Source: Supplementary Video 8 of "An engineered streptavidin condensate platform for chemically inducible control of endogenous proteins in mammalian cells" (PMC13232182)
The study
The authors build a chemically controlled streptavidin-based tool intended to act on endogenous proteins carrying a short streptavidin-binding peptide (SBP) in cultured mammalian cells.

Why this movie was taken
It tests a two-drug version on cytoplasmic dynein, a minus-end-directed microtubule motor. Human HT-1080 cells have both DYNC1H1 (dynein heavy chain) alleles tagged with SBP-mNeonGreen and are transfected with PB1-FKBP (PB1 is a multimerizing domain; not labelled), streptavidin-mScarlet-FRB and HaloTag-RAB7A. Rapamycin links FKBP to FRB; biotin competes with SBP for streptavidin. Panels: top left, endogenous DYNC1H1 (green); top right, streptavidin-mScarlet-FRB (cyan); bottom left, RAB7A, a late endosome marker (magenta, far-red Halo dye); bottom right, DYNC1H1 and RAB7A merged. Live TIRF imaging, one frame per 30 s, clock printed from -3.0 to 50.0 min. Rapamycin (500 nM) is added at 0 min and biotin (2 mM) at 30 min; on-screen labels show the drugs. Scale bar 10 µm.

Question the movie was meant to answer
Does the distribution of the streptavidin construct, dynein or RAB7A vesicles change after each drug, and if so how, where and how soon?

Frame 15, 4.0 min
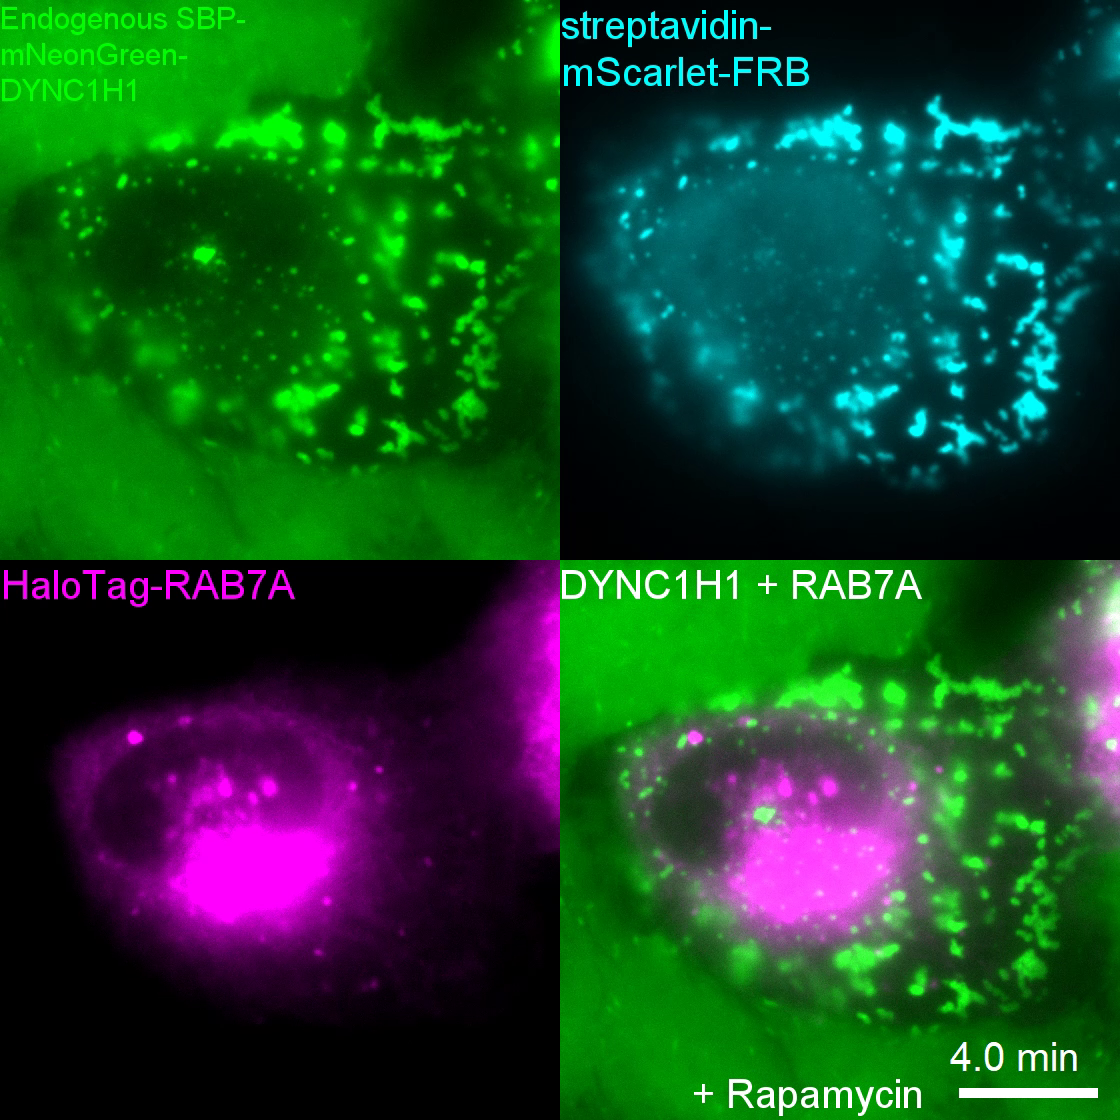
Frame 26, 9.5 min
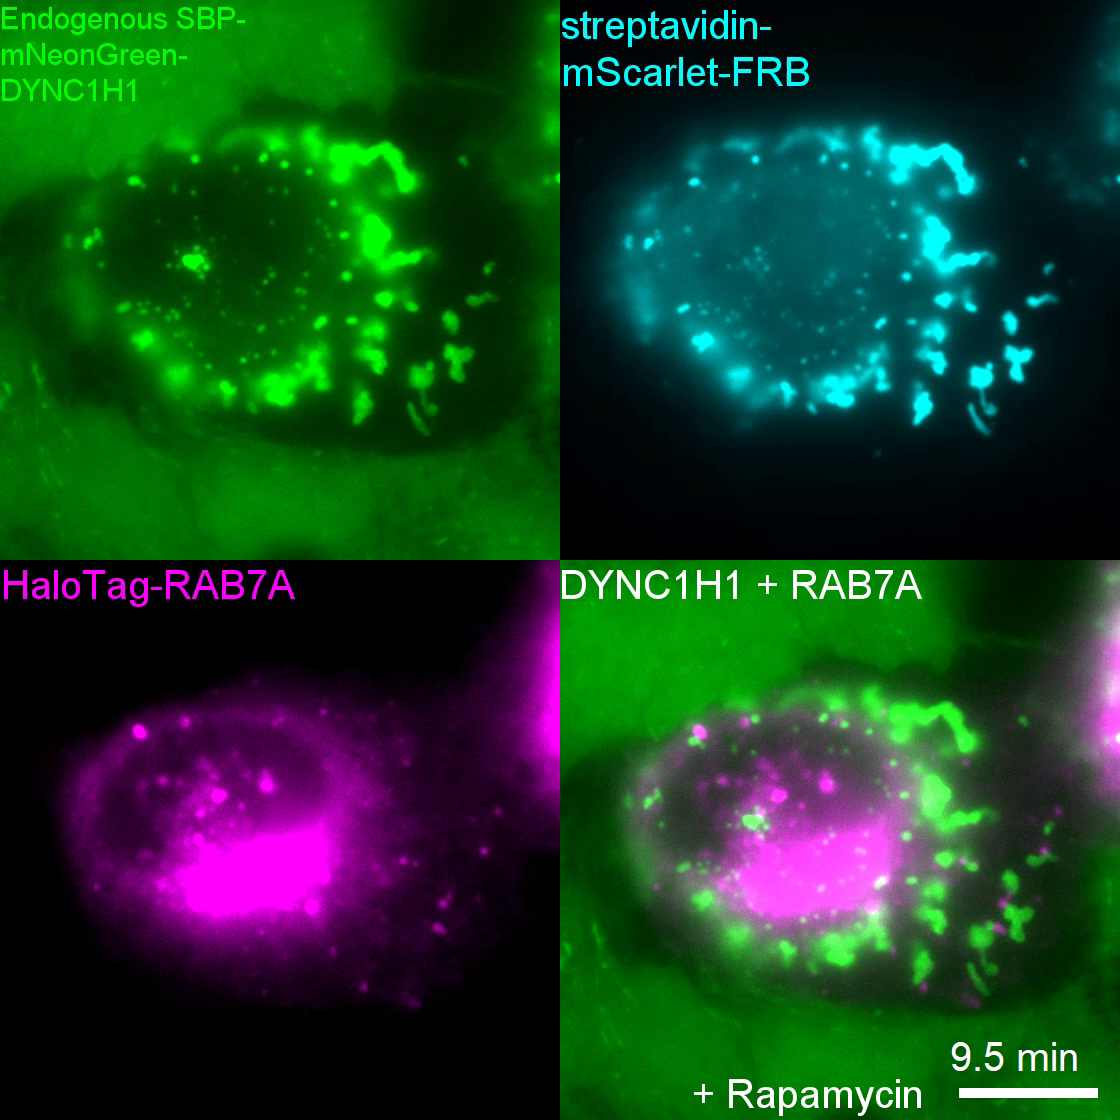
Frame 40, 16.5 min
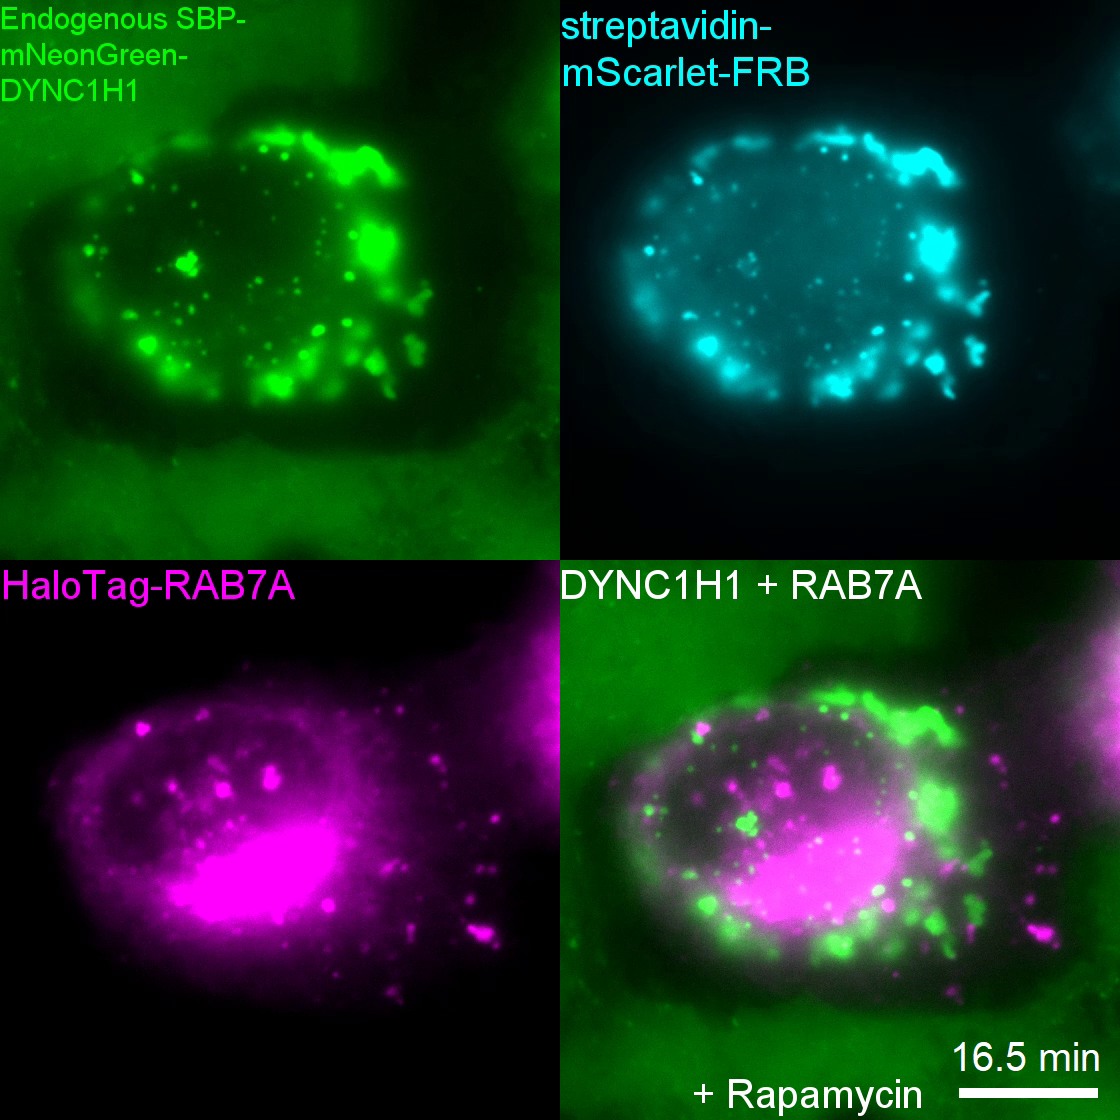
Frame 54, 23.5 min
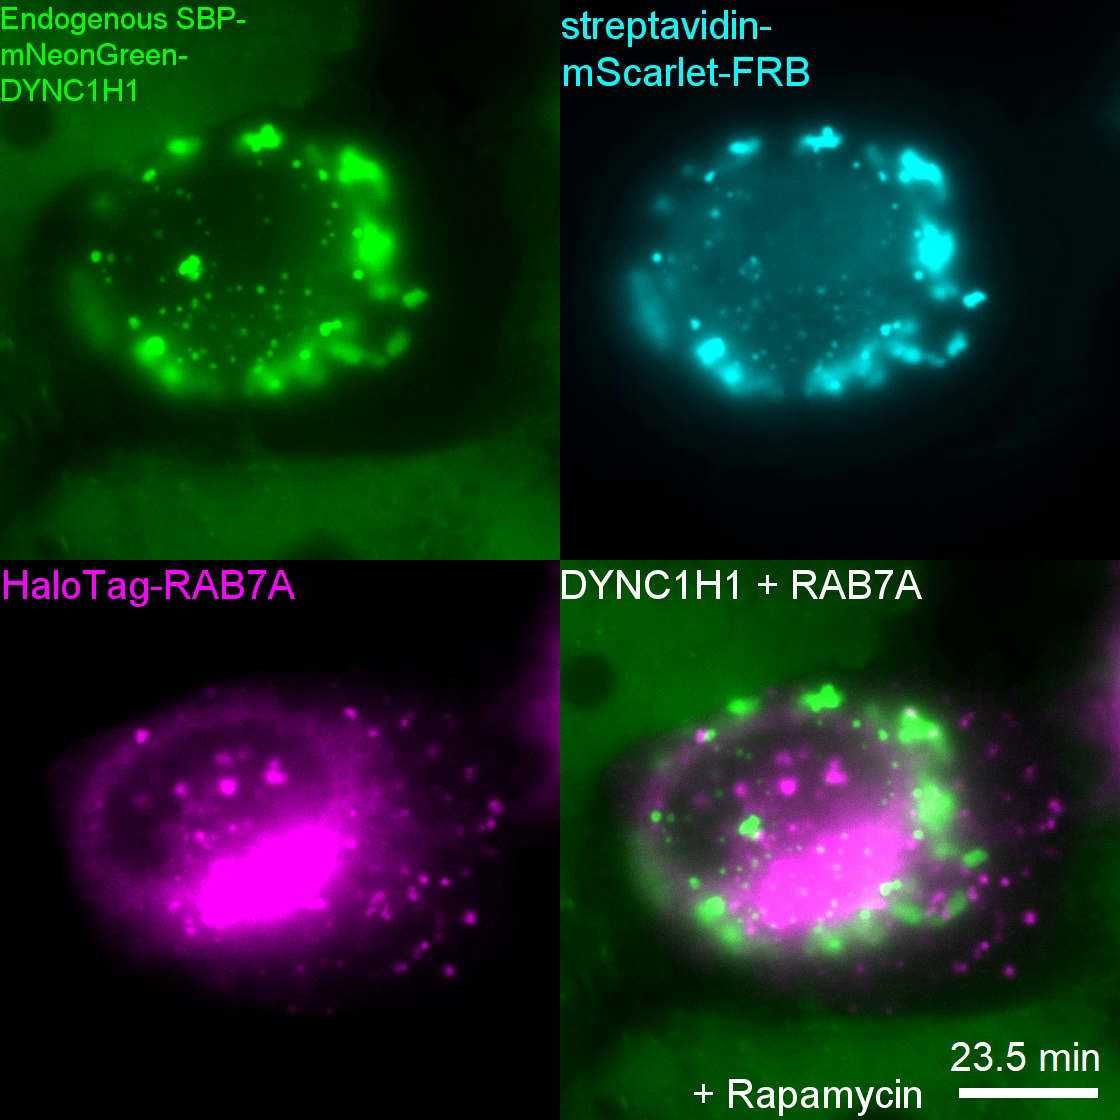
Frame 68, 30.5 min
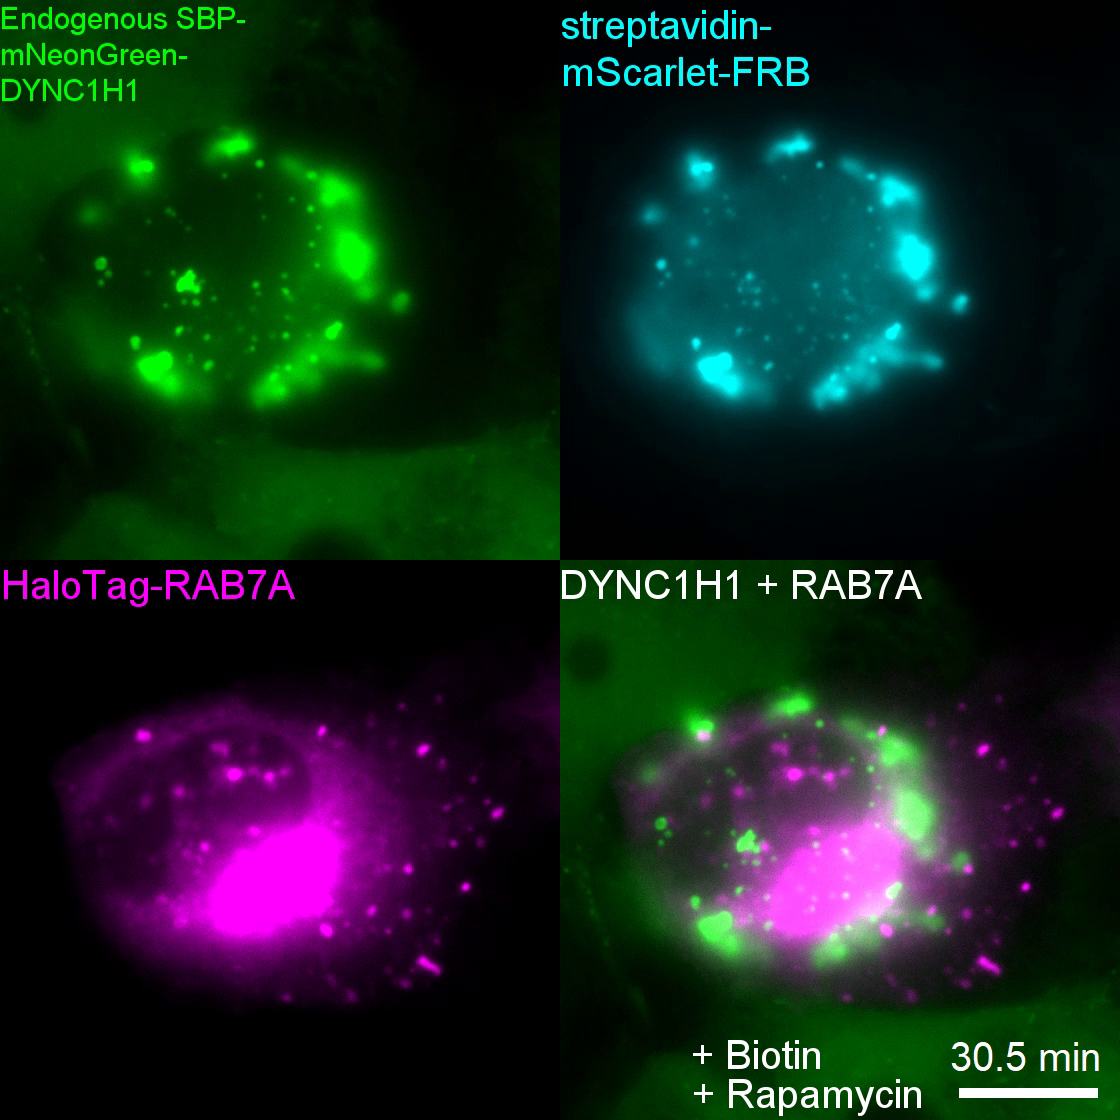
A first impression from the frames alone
The synthetic scaffold is carried to a perinuclear ring, stops there, and stays after losing most dynein. Seen: after rapamycin the aggregates move inward over about 20 min, slow down and hold a ring. After biotin the streptavidin ring remains and some clumps creep about 1 µm further with little dynein on them. The companion SBP-YFP movie mentioned in the notes also converges. Inference: a general centripetal process, such as actin flow, contraction or steric exclusion from the thin periphery, moves the clusters, and clustered dynein may only add to it. The tool may therefore relocate a target as well as sequester it, which would affect interpretation of any protein it captures.

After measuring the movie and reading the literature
Drug-made protein clumps drift inward, forming a ring
In the two fully visible cells filmed while a drug made a streptavidin trap clump, one trapping dynein and one trapping a plain fluorescent protein, the outer clumps drifted slowly inward and ended in a ring around the cell body; what carries them was not tested.

What moves the clumps was not tested: neither rapamycin movie labels or blocks actin, myosin or microtubules, and the two cargoes were filmed in different cell lines. The movement itself is seen in two fully visible cells, one per cargo.

In the dynein cell, rapamycin turns the diffuse streptavidin construct into clusters, first at the thin margin. Mean cluster radius then falls from 13.5 to 9.9 µm in 30 min. Four of eight sectors, those with the broad lamella, account for most of it. Clusters beyond 20 µm move in at about 0.43 µm/min, those at 8-12 µm at 0.15, and those within 8 µm show no consistent drift. Outer tracks are directed and inner ones are not.

The left and bottom outline stays put. The right edge could not be settled: proxies recede about 2-5 µm while the outer clumps move about 10. RAB7A vesicles spread outward meanwhile. So a gap opens between clumps and margin, but edge retraction may contribute.

After biotin the scaffold stays while most dynein leaves; about a third of the displayed excess remains. The claimed further creep is mostly not convergence: mean radius is flat, the left side follows the cell's own 2.8 µm shift, and a right clump fades, although the right sector alone does fall 1.3 µm.

The SBP-YFP cell also converges, 12.7 to 9.9 µm. In four of five sectors its edge holds or advances; in the fifth, edge retraction could explain the movement. Three results weaken a simple shared flow: the YFP cell is several times slower, its speed does not rise toward the edge, and a partly visible neighbour showed no measured convergence, though it looks similar by eye.

Dynein as main driver is unlikely, because dynein-loaded clusters near the centre stay put and the ring stops about 10 µm from the presumed centrosome. It may add speed. Inward peripheral flow, probably actin, is the best account at about 60%. The nearest opened paper, PMC7840912, reports keratin granules moving inward at 0.33 µm/min with actomyosin.

Figure 5b and 5e show the ring, but text and plots treat only clustering, release and vesicle counts; no supplementary figure covers this system. What remains is a probable new case of known behaviour and a practical caution: this trap can move its cargo. Blocking actomyosin or microtubules with both cargoes in one cell line would decide the cause.

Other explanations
1. Trapped dynein walks clumps to the centrosome: about 15% as main driver. For: faster in the dynein cell. Against: dynein-loaded clusters within 8 µm of the centre stay put; the ring stops ~10 µm from the bright dynein spot taken as the centrosome; the YFP cell also converges; RAB7A spreads outward. Centrosome and ring centre are too close to separate by direction.
2. Edge retraction or cell contraction dragging the clumps: about 10% as main driver before biotin. For: right-edge proxies recede 2-5 µm, and one YFP sector matches its edge. Against: outer clumps move ~10 µm, left and bottom outlines stay, and most YFP sectors move in as the edge holds or advances. After biotin, cell translation is the better account.
3. Contraction and coalescence of a connected gel: about 10%. For: cluster count falls 157>37 and strings fuse. Against: isolated outer puncta drift steadily too.
4. Steric exclusion from the thin periphery alone: about 5%. May set where clumps stop.
5. Stage drift or display artefact: <3%; sectors move in different directions and RAB7A does not follow.

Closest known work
PMC7840912 (opened by passages) is nearest: mutant keratin granules in MCF-7 cells move from periphery inward at 0.33 µm/min, in a peripheral zone, slowed to 0.22 by para-nitroblebbistatin and moving with actin and myosin. Same: inward direction, speed of the dynein cell, fusion, restricted zone. Differs: natural keratin aggregates with possible actomyosin links, and the cytoskeleton was tested there. Left as new: the same kind of drift for a synthetic PB1-streptavidin trap, seen in two cells, carrier untested.
PMC13232182 (source, opened): displays but does not describe it.
PMC12234719 (RELISR condensates, full text word-searched): no match for perinuclear, retrograde, periphery or moved.
PMC5390312 (search opening only): PB1/Azami-Green droplets; transport not assessed by me.
PMC1896156, PMC4058076 (search openings only): aggresomes reach the centrosome along microtubules; here the clumps stop in a ring.

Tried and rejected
Post-biotin convergence (mean ring radius flat; translation and fading explain most of the shift). Whole-cell contraction as sole cause, though the right edge could not be settled. YFP outline at threshold 25 during rapamycin (biased by depletion; lower thresholds used). Neighbouring cells as extra cases: upper YFP cell cut off and contaminated, upper-right main-movie cell blurs and leaves view. Clump brightness as mass (saturation). Pre-formed condensate movies as transport tests. HT-1080 versus U2OS speed as evidence for dynein (confounded).

